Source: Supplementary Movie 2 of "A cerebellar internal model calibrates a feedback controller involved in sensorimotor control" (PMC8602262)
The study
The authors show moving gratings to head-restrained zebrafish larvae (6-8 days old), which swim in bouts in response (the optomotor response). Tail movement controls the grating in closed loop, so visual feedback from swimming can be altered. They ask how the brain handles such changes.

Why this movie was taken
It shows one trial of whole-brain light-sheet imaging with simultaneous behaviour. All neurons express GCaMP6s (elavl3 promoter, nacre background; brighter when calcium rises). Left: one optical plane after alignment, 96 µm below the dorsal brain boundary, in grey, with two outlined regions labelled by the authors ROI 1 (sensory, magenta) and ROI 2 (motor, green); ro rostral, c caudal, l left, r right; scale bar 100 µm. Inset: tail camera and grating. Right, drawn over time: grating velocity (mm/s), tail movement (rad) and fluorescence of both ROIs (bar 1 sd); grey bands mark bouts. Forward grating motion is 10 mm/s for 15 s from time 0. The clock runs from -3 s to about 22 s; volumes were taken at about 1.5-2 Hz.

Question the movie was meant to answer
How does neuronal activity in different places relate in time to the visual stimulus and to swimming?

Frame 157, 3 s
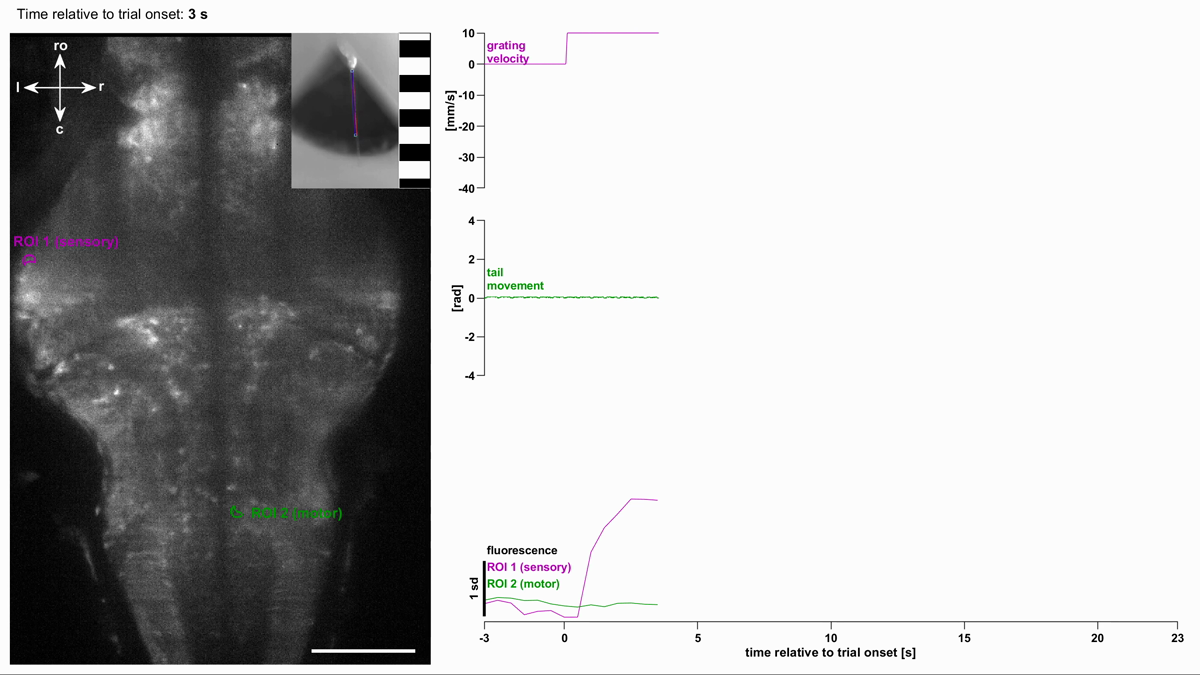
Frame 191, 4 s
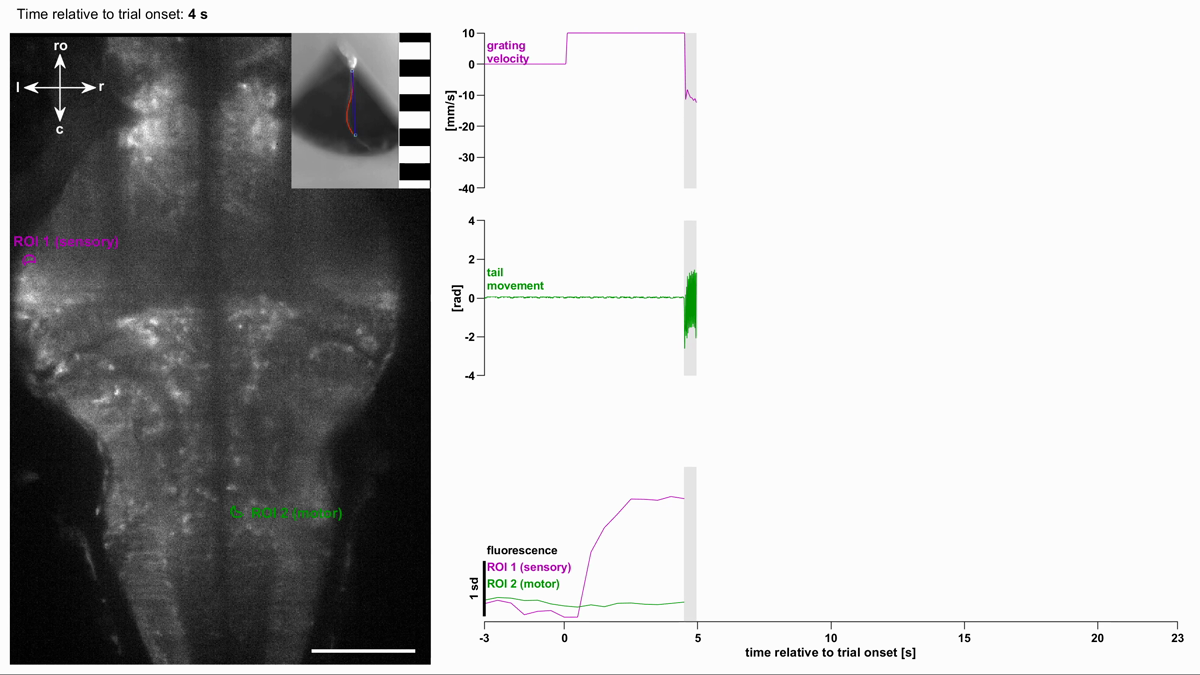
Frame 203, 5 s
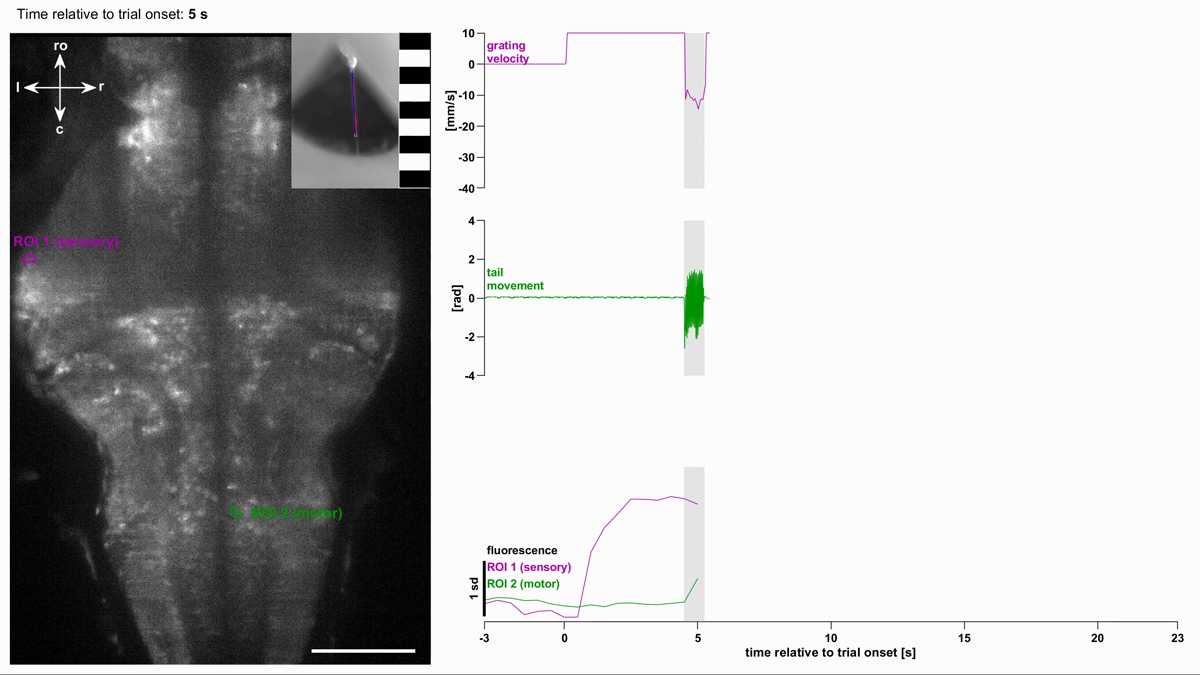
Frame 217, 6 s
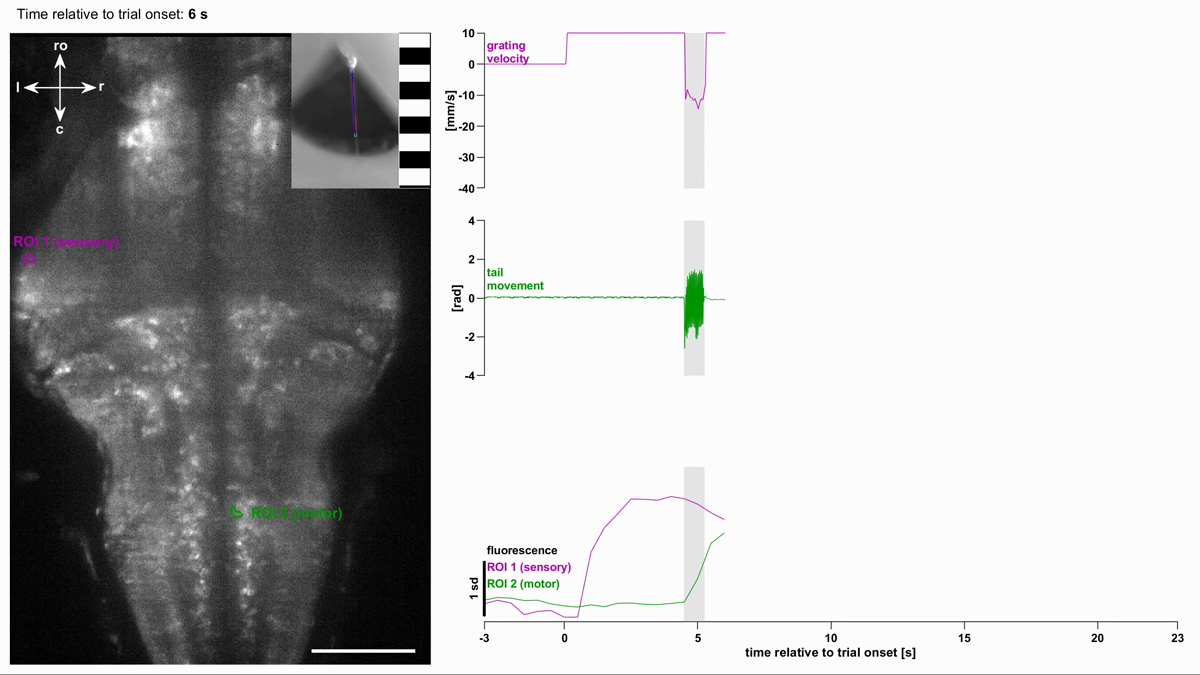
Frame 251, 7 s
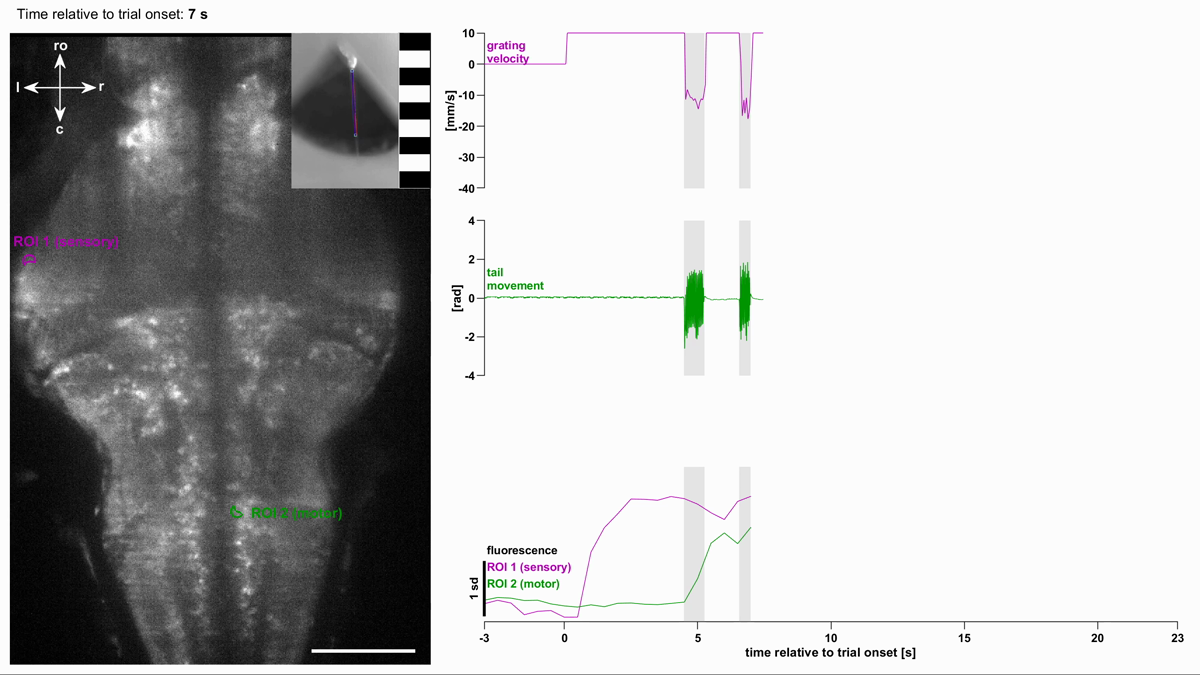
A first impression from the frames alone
Medial anterior cells ramp through constant flow and hold between the first two bouts. Seen: these cells climb after the sensory ROI has reached its plateau, before any tail movement, while the motor ROI stays flat. They lose little in the first pause. Known: anterior hindbrain neurons accumulate motion evidence in other work. Inference: this intermediate stage could store drive between bouts and explain the shorter later pauses. Slow recruitment under constant flow would look the same.

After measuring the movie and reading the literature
Midbrain-hindbrain cells climb before the first swim
While stripes drift steadily past a fish that is not yet swimming, 21 of 96 measured cells near the midline at the midbrain-hindbrain border brighten slowly over about four seconds; the paper already maps such slow cells as integrators of visual motion, and this one trial does not show that they store a drive to swim.

A larval zebrafish sees stripes start moving at time 0 and waits 4.5 s before its first swim. That wait separates what the brain does with motion from what it does with swimming. The test this finding needs, whether cell level predicts swim latency or pause length over many trials, cannot be run on one trial of one fish.

The climb itself is there. With local background removed, and cells chosen on one half of the volumes and measured on the other, 21 of 96 spots in the medial anterior zone brighten and 4 dim; before flow the same test gives 1 and 2. Eleven are left and ten right. They average 1.2, 5.1, 7.6 and 9.9 grey levels at 0.5, 1.5, 2.5 and 3.5 s. The sensory area has nearly levelled by 2 s, and 31 caudal motor cells stay flat until the bout. The climb after the sensory plateau is modest: 15 of 21 cells. Neighbours respond only to swimming.

The hold is weaker. The average hardly changes through the first pause, but 12 of 21 cells fall and 13 of 21 are below their pre-bout level by its end. Motor cells also lose little. The stripes are moving throughout the pause, so no memory is needed. The six pauses do not shorten steadily: 1.38, 1.13, 1.58, 0.57, 1.92 and about 1.2 s.

Nor is accumulation settled. A steady step seen through the calcium indicator fits almost as well as a slower rise, and the fitted time constant ranges from 1.3 s to the limit of the fit. It does exclude the fast sensory time course. The paper-style fit gives 0.5-1.0 s, below the authors' cut-off for integrators. Decay after the stripes stop does not differ reliably from motor cells.

The other movies cannot repeat the test. The source paper already reports the core: slow sensory cells across six fish, with a median time constant of 2.1 s, in the dorsal raphe with surrounding reticular formation, pretectum and thalamus. Its model contains an integrator that climbs before the first bout and drive that shortens pauses. A later paper finds motion integration in the anterior hindbrain; two behavioural studies favour starting swims without accumulation.

Seen: a slow, flow-driven climb in 21 of 96 spots. Untested: storage, cause and any effect on swimming. It is sound, ordinary and in the source paper.

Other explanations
1. Step-like or slowly recruited tonic response filtered by GCaMP6s. For: the fits above. Against: the sensory area rises with tau 0.85 s with the same indicator, though it may adapt. About 45%; not excluded.
2. Drive stored between bouts, shortening later pauses. Untested. Against: the grating runs at 10 mm/s in every pause, so holding needs no memory; 13/21 cells are below their pre-bout level by 6.5 s; motor cells hold about as well; the six pauses are 1.38, 1.13, 1.58, 0.57, 1.92 and about 1.2 s, with no steady shortening. Only the 4.5 s latency is longer than they are. About 10%.
3. Motor preparation. For: some acceleration in the last sample at 4.5 s, which touches bout onset. Against: starts with flow, while motor cells stay flat. About 10% as main cause.
4. Scattered light, drift or focus. Against: local-surround subtraction, stable registration and the null of 1 up, 2 down. Under 5% for the selected cells. Surround subtraction can itself lower cells when neighbours light up during swimming, so the post-bout falls in item 2 are less secure than the pre-bout rise.

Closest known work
Nearest is the source, PMC8602262 (opened): same region, slow rise and proposed role; it averages trials and six fish. Nothing is left as new except a single-trial description.
PMC12963418 (opened in passages): motion integration mainly in the anterior hindbrain, with dot stimuli and two-photon imaging; cites Bahl and Engert 2020 and Dragomir et al. 2020 for temporal integration. Those two were not opened (PMC7295007 closed; Dragomir not found).
PMC9998047 (opened in passages): its behavioural model starts bouts from immediate flow without integration and uses leaky integration for intensity; speaks against ramp-to-threshold timing.
PMC4436576 (opened in passages): latency better described by a memoryless Poisson process than by integrate-and-fire; also against.

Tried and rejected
Region averages mix motor signal and scattered light; replaced by surround-subtracted spots. A free exponential that included the bout-onset sample ran to its bound; refitted without it, still with an interval that reaches the bound. Lag tests in checks failed on an indexing error; redone in a check. The first 20-of-79 count selected and measured on the same volumes; replaced by the split count of 21 of 96. My first report called the hold confirmed on the mean trace; the cell counts in a check do not support that. Folding movie 3 by trial was too coarse.

